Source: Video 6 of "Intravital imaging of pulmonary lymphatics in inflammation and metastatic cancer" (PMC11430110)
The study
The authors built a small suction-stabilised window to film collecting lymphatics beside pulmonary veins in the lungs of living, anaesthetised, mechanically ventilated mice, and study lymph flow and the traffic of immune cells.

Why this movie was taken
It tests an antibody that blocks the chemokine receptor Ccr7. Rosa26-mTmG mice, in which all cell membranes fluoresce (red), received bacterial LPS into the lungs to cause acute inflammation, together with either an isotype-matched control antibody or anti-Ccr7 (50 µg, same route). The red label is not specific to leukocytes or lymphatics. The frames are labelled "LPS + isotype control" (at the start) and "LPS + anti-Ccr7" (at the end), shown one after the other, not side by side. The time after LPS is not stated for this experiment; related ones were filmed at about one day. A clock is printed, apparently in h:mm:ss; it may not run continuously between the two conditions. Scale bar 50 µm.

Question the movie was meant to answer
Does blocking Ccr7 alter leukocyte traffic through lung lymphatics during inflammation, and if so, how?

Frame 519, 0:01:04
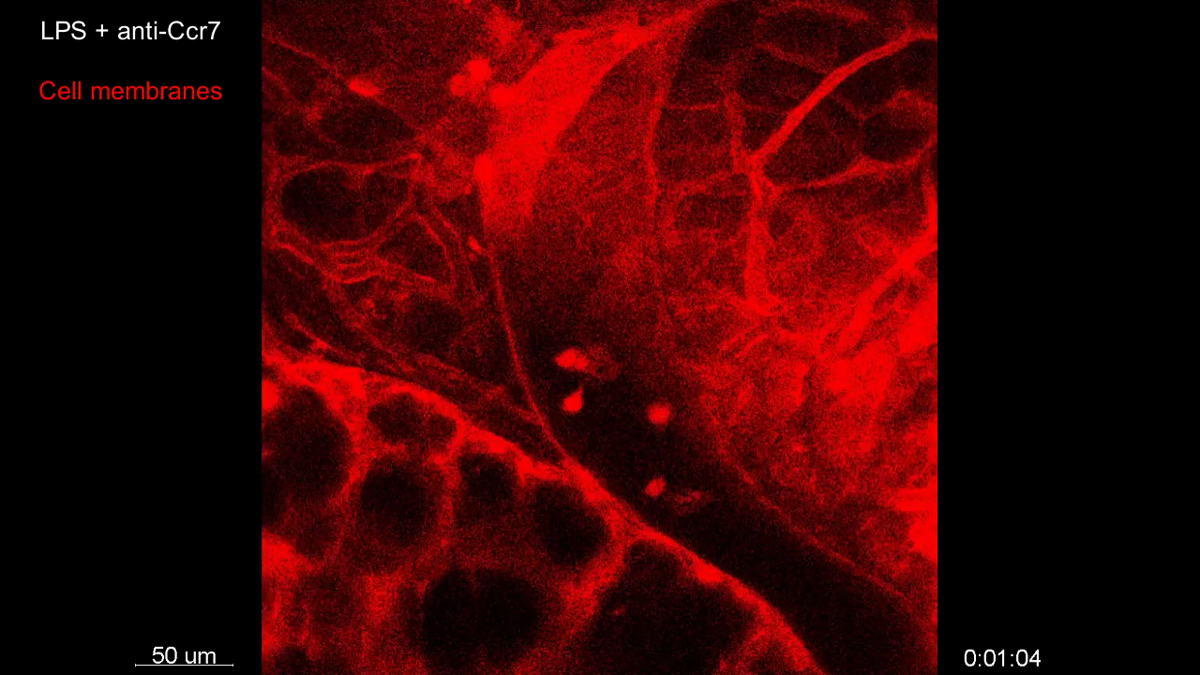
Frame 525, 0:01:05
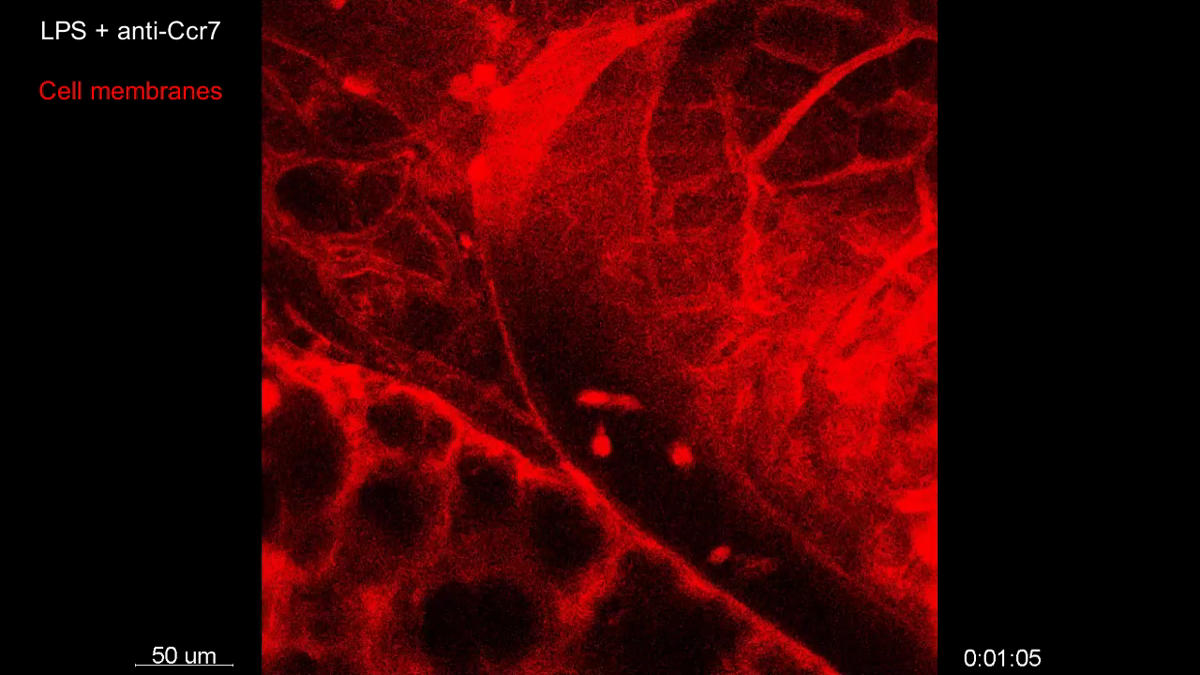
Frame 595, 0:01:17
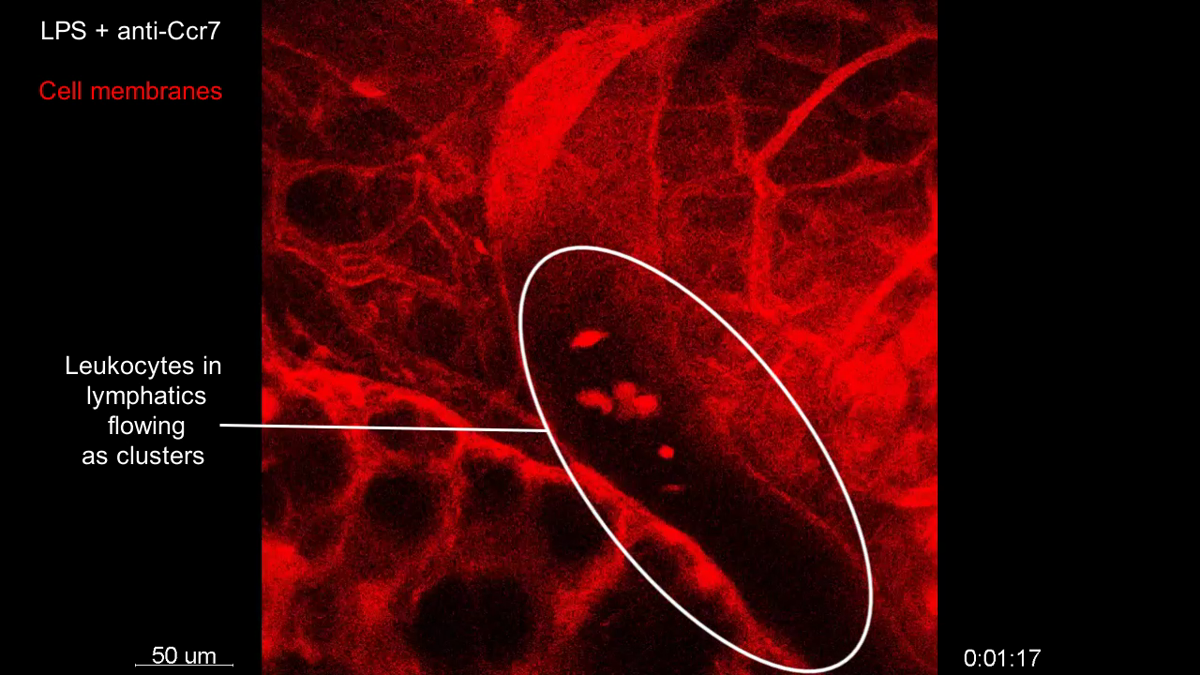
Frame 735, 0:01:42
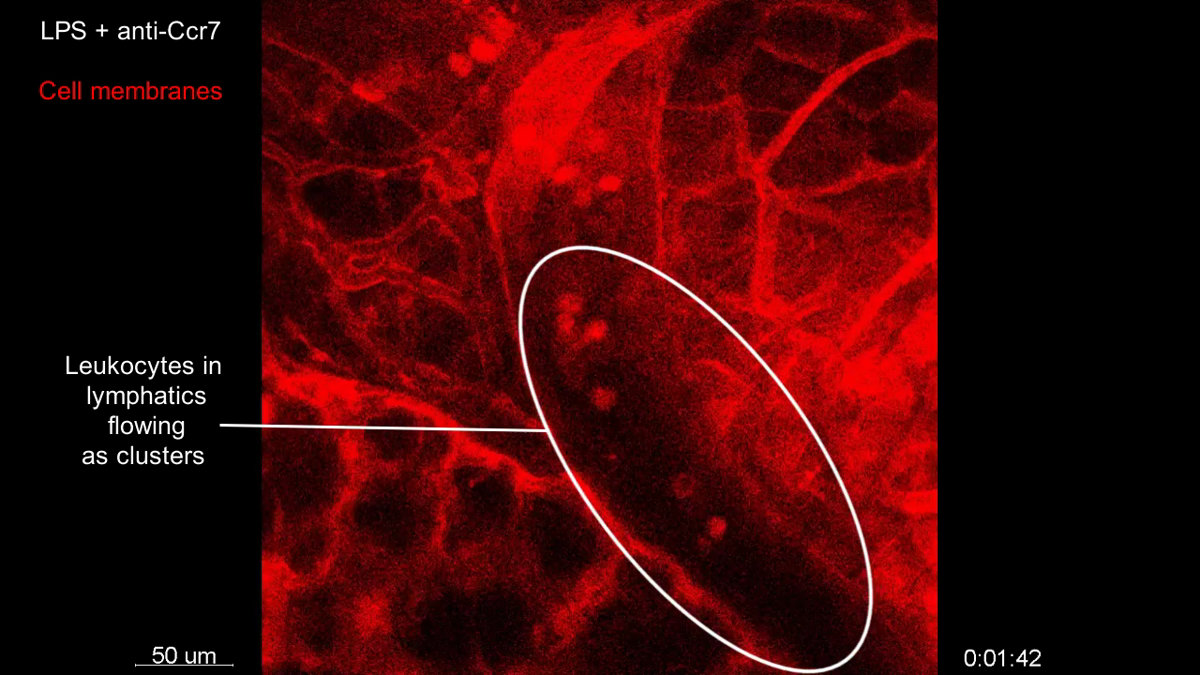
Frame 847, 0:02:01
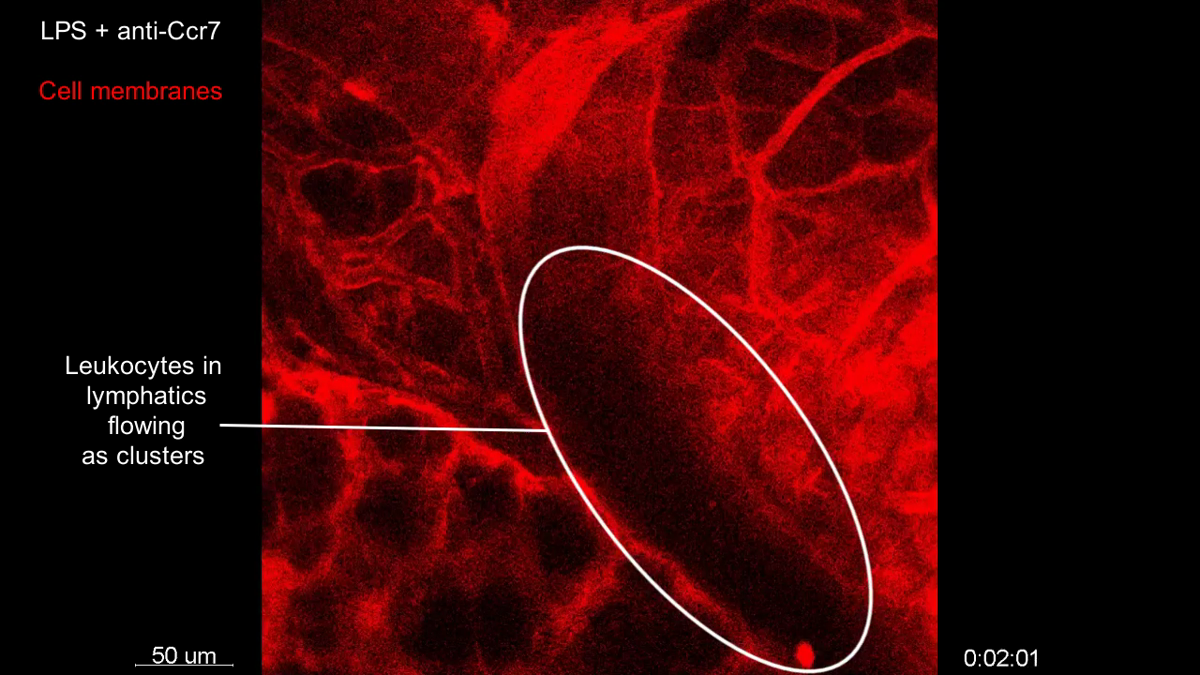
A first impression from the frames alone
Treated lymph may hide a brief, fast back-and-forth pulse inside single images. Seen: in frame 750 the leukocytes nearest the bright mass are flattened bars, the next ones are streaks about 30 µm or longer along the vessel, and those farther downstream are round. In frame 774 thin flat bodies again lie just upstream of long streaks, while cells near the mass are round. The lumen also looks unusually dark and crisp around the streaks, as if the vessel or optical plane moved then. Known: in line-by-line scanning, motion with the scan stretches a cell and motion against it compresses it. Inference: neighbouring cells of one stream are unlikely to differ this way unless flow changed sign between the scan lines that recorded them, with transient speeds far above the net 25 to 45 µm per second. If so, lymph here oscillates much as in the control, and the apparent steady forward flow is undersampling. Depth motion or true cell deformation could contribute. This revises the notes, which took the streaks as fast motion but did not read direction from them.

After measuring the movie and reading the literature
Rapid jolts distort cells in slow lymph images
In one anti-Ccr7-treated, inflamed mouse lung, a brief tug on the lymph vessel and its surroundings squashes and stretches passing white cells within single slow images; this probably hides a quick backward-then-forward movement, of the kind the paper already plots for inflamed lungs without the antibody.

What cannot be settled comes first: without line time, scan direction, ECG or airway pressure, neither the direction nor the cause of this motion can be measured from the movie. The streak count also came out against a simple reading, because most long objects at the pulse are the vessel wall, not cells.

The reader's observation stands. Flat bars lie upstream of long streaks in five images by eye (747, 753, 759, 765, 771), while the images between are mostly round-celled. Automatic counting agrees for flattening: 11 of 36 blobs in the distorted images against 4 of 41 in the alternate ones, although it scored none in frame 747, where some bars merge. The event is not confined to this batch. A band of distorted tissue appears in about every second image, with or without cells, and drifts down the frame.

I then took the timing only from tissue far from the lymph. It still predicts flattened cells: 22 of 46 blobs in the bin before the tissue peak, with no shuffled set of 2000 matching the pattern, and the result holds outside the batch. Eighteen of 44 flat blobs fall elsewhere, so some cells may simply be flat. Stretched cells follow the peak in only 5 of 8 usable cases.

Raster physics explains squashing as motion against the scan and stretching as motion with it (PMC6610068). If scanning runs downward, cells went back and then forward. One group sat about 25 µm behind its path while tissue to the right barely moved. But the adjacent wall bulges at the same moment, so reversal relative to the wall is close to even odds. The net forward drift, about 43 µm/s for this group, is real; what the slow images hide is the jolt.

The pacemaker is probably the heart. A breathing-like alias is separate and drifts differently, and two of the best pulse rates, 172 and 289 per minute, suit an anaesthetised mouse, though aliasing leaves others open. Fig. 2G shows sharp there-and-back spikes with the ventilator off, and large swings with it on, in LPS lymphatics without antibody. The journal version raises cardiac motion as a driver. Fig. 4F-H, which shows this experiment, reports only flow and clusters. Wild-type media-4 has similar bars, streaks and bands, so an antibody effect is unlikely.

The interpretation is partly supported: a hidden brief back-and-forth is likely, in one treated vessel, but similarity to the isotype control was not measurable. What is left as new is the in-image signature and its timing; the motion itself is already plotted by the authors.

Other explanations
1) Bulk tissue, wall or focal-plane motion carries or reveals the cells, with no flow relative to the wall: about 45% as the main cause, compatible with a heartbeat. For: most of the 42 elongated objects are wall, present in images without cells. Against: right-hand tissue in 747 moved 2 px or less while one cell group was about 50 px off its path.
2) Ventilation is the pacemaker: about 20%. For: Fig. 2G ventilator-on swings; near-harmonic frequency. Against: separate slow alias and non-monotonic pulse phase.
3) Truly elongated or flat cells: about 5% as the main cause, but they probably account for some of the 18 flat blobs out of phase. Against: flattening follows a clock taken from distant tissue.
4) Blended or compressed frames: <5%. Against: repeats are display holds; distortion is confined to a band of rows.
5) An anti-Ccr7 effect: <5%. Against: similar shapes in media-4 and motion in Fig. 2G without antibody; but only one treated vessel was examined.

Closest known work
PMC11430110 (opened; source): Fig. 2G shows reversing cell motion in LPS lymphatics without antibody, in fast tracks. Nearest known result.
PMC11837973 (opened by passages; journal version): proposes changed ability of cardiac motion to drive lymph flow in inflamed lungs; no heartbeat-timed measurement in the passages read.
PMC6610068 (opened by passages): red cells look longer when scanned with their motion and shorter against it; same physics, blood line scans.
PMC12828174 (listing only): review of respiratory and circulatory effects on thoracic duct lymph.
Left as new: only the intra-image signature in one anti-Ccr7 vessel, and its timing to distant tissue.

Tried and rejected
Streak detection mostly found wall, so stretching is not claimed statistically. The earlier cell-phase test used a tissue mask that could contain cells; replaced by a check. Block registration hit its ±26 px limit in some bands, so wall displacement is not quantified there. The first band finder was dominated by bottom rows. Tracking in the isotype control locked onto wall and the kymographs were contaminated, so 'much as in the control' is untested. The media-4 period fit explained about 5%. Ventilator-off media-1 was too sparsely decoded. The pulse rate cannot be fixed: 0.736, 1.474, 2.474 and 5.474 cycles/image fit far tissue about equally well (0.20-0.22).

